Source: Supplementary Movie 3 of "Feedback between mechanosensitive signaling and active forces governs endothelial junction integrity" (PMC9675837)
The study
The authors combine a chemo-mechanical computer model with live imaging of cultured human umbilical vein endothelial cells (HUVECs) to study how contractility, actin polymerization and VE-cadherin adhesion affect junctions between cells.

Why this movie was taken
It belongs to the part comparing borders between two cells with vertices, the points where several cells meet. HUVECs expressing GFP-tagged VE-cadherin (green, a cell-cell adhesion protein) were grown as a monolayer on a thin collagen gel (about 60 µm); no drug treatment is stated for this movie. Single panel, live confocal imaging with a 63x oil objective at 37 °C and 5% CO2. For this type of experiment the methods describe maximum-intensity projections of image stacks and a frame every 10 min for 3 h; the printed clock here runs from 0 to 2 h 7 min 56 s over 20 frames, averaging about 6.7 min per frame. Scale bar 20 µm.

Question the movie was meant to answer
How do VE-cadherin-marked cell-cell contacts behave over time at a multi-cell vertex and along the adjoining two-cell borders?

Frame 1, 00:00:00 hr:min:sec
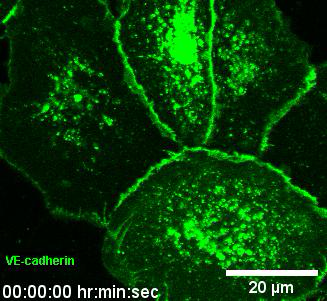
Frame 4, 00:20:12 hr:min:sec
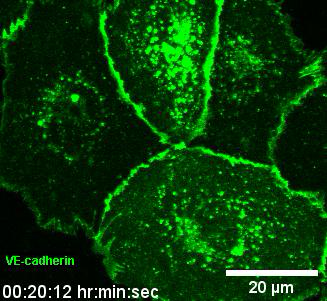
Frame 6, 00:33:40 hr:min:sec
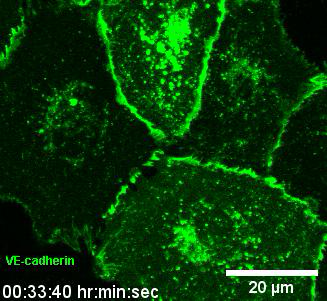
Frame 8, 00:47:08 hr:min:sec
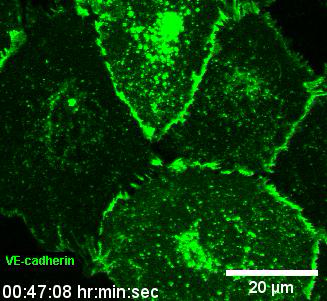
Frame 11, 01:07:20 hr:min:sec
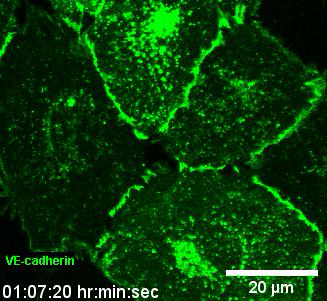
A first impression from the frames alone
Neighbour exchange stalls with side cells apparently touching but no VE-cadherin border between them. Seen: the short wedge-domed contact shrinks to one compact VE-cadherin patch (frames 4-5), the patch disappears (frame 6), and the wedge tip lifts away (frame 7). The strip is then still about as bright as the side cells, yet no VE-cadherin line crosses it. A real hole opens there later (frame 10), and the original neighbours finally rejoin. In other tissues a shrinking contact that passes through a four-cell point usually grows a new border at right angles. Inference: the missing step here is building adhesion on the new interface, not bringing membranes together, so a failed exchange may itself create the gap. This links the later opening to a topological event rather than to simple tearing.

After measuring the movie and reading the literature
Cell corner loses adhesion before visibly opening
At one corner where four blood-vessel lining cells meet, two opposite cells part and for at least one frame the space between them looks covered but has no normal adhesion line, before a clear hole opens; whether a failed swap of neighbours caused the hole cannot be told from this single event.

The claim that matters, a failed neighbour exchange causing a gap, needs three tests: whether the side cells touch, which event comes first, and whether shrinking contacts open more often than stable ones. None can be settled here. There is one vertex, one label and 6.7 min between frames, and the side cells are too alike in brightness to find where either ends.

What is seen in that one event is as follows. The wedge and domed cells share a contact that shortens from about 30-34 px to 14-27 px and is lost by frame 6. In frame 7 a strip about 3.9 µm high separates them. Its brightness (20-24) is that of the side cells (22, 25), not of a true hole (5-6). Its brightest structures fall well below those on a nearby dim border (73 versus 120), although thin threads from the wedge enter it. So the first reader is right that the space is covered without a normal VE-cadherin line, clearly for one frame. In frames 8-9 a dark trough is visible, but its darkest value is no lower than that beside intact borders in frame 1, so an early hole there is only suggested. The clear opening is frame 10. The domed edge moves at least as much as the wedge tip, partly with tissue shift. The original contact is back by frame 20.

Several results weaken the exchange reading without ruling it out. No resolved four-cell point appears in any of 20 frames. The domed-left border is also breaking: its bright coverage drops in frame 5, but a hole beyond baseline appears only in frame 6, the frame in which the patch is gone. Tearing and contact loss therefore cannot be ordered. In Movie 11 a covered, line-poor stage precedes only 1 of 2 holes, and Movie 1 shows gaps on a two-cell border.

The simplest account is spontaneous rupture and healing with membrane briefly bridging the opening; whose membrane, and what pulls, is inferred. Against it, the strip matches the side cells better than later refills do.

The source paper shows this vertex only at 0, 70 and 130 min in Fig. 4a and explains it by high bond force. Vertex-preferring HUVEC gaps, overlapping lamellipodia and transient gaps at Drosophila four-cell points are published. What remains is one endothelial example worth filming with coloured cells and a membrane label.

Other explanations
R1. Failed neighbour exchange creates the gap (first reader), about 12%. For: the contact shortens, strip brightness equals side cells, no normal line crosses, and the clear hole comes later. Against: no resolved four-way point; the domed-left border is also breaking by frame 6 at the latest; 1 event. Not tested: whether the side cells touch, since they differ by only about 3 grey levels in frame 7.

R2. Side cells extend lamellae under or over the retreating cells, and the hole opens when these retract, about 15%. For: strip brightness. Against: no leading edge or VE-cadherin plaque is seen. Compatible with rupture.

R3. Blur, projection or compression fills in a narrow gap, about 8% as the full account. For: dark rims and blocky artefacts shift local values. Against: a 3.9 µm strip is resolvable and true holes read 5-6.

R4. A weak new side-side border below detection, small as a full account. A nearby dim border is well above the strip, but an early weak contact cannot be excluded.

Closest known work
Nearest opened: PMC6894751. In Drosophila, wild-type tissue forms transient apical gaps where four cells meet, likely single T1 transitions, and they last longer in Sidekick mutants. Same general idea with many quantified events; differs in being an epithelium and adherens-junction level. 

PMC9675837 (source, opened): same vertex opening and healing; intermediate stage not discussed in what I read.
PMC6497229 (opened): spontaneous HUVEC gaps prefer vertices, with CD31 controls; no neighbour exchange in the passages read.
PMC7815704 (opened): endothelial lamellipodia overlap neighbours where VE-cadherin is low and form new adhesions.
PMC8380458 (opened): zebrafish rasip1 mutants detach at tricellular junctions.
PMC6119192 and PMC11500814: abstracts seen in searches only.

Left as new: one endothelial vertex where a covered, line-free strip is visible for at least one 6.7-min frame before a clear gap.

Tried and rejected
My own first claim that the domed-left border is perforated before the patch is lost: the frame-5 dark value (14) lies within the intact baseline of 14-16, so the order is withdrawn as evidence; only the image and the coverage drop suggest it. My first claim that a hole is proven in the strip in frames 8-9: values 10 and 9 are no clearer than 10 in frame 1, so it is downgraded to suggested. Locating a left/right interface by grey level failed. Strip brightness cannot assign the membrane to a cell. Automated dark-run edge tracking was unreliable. Counting pixels below 13 on the domed-left border did not separate frame 5 from baseline (39 versus 27-39). No population test was possible.

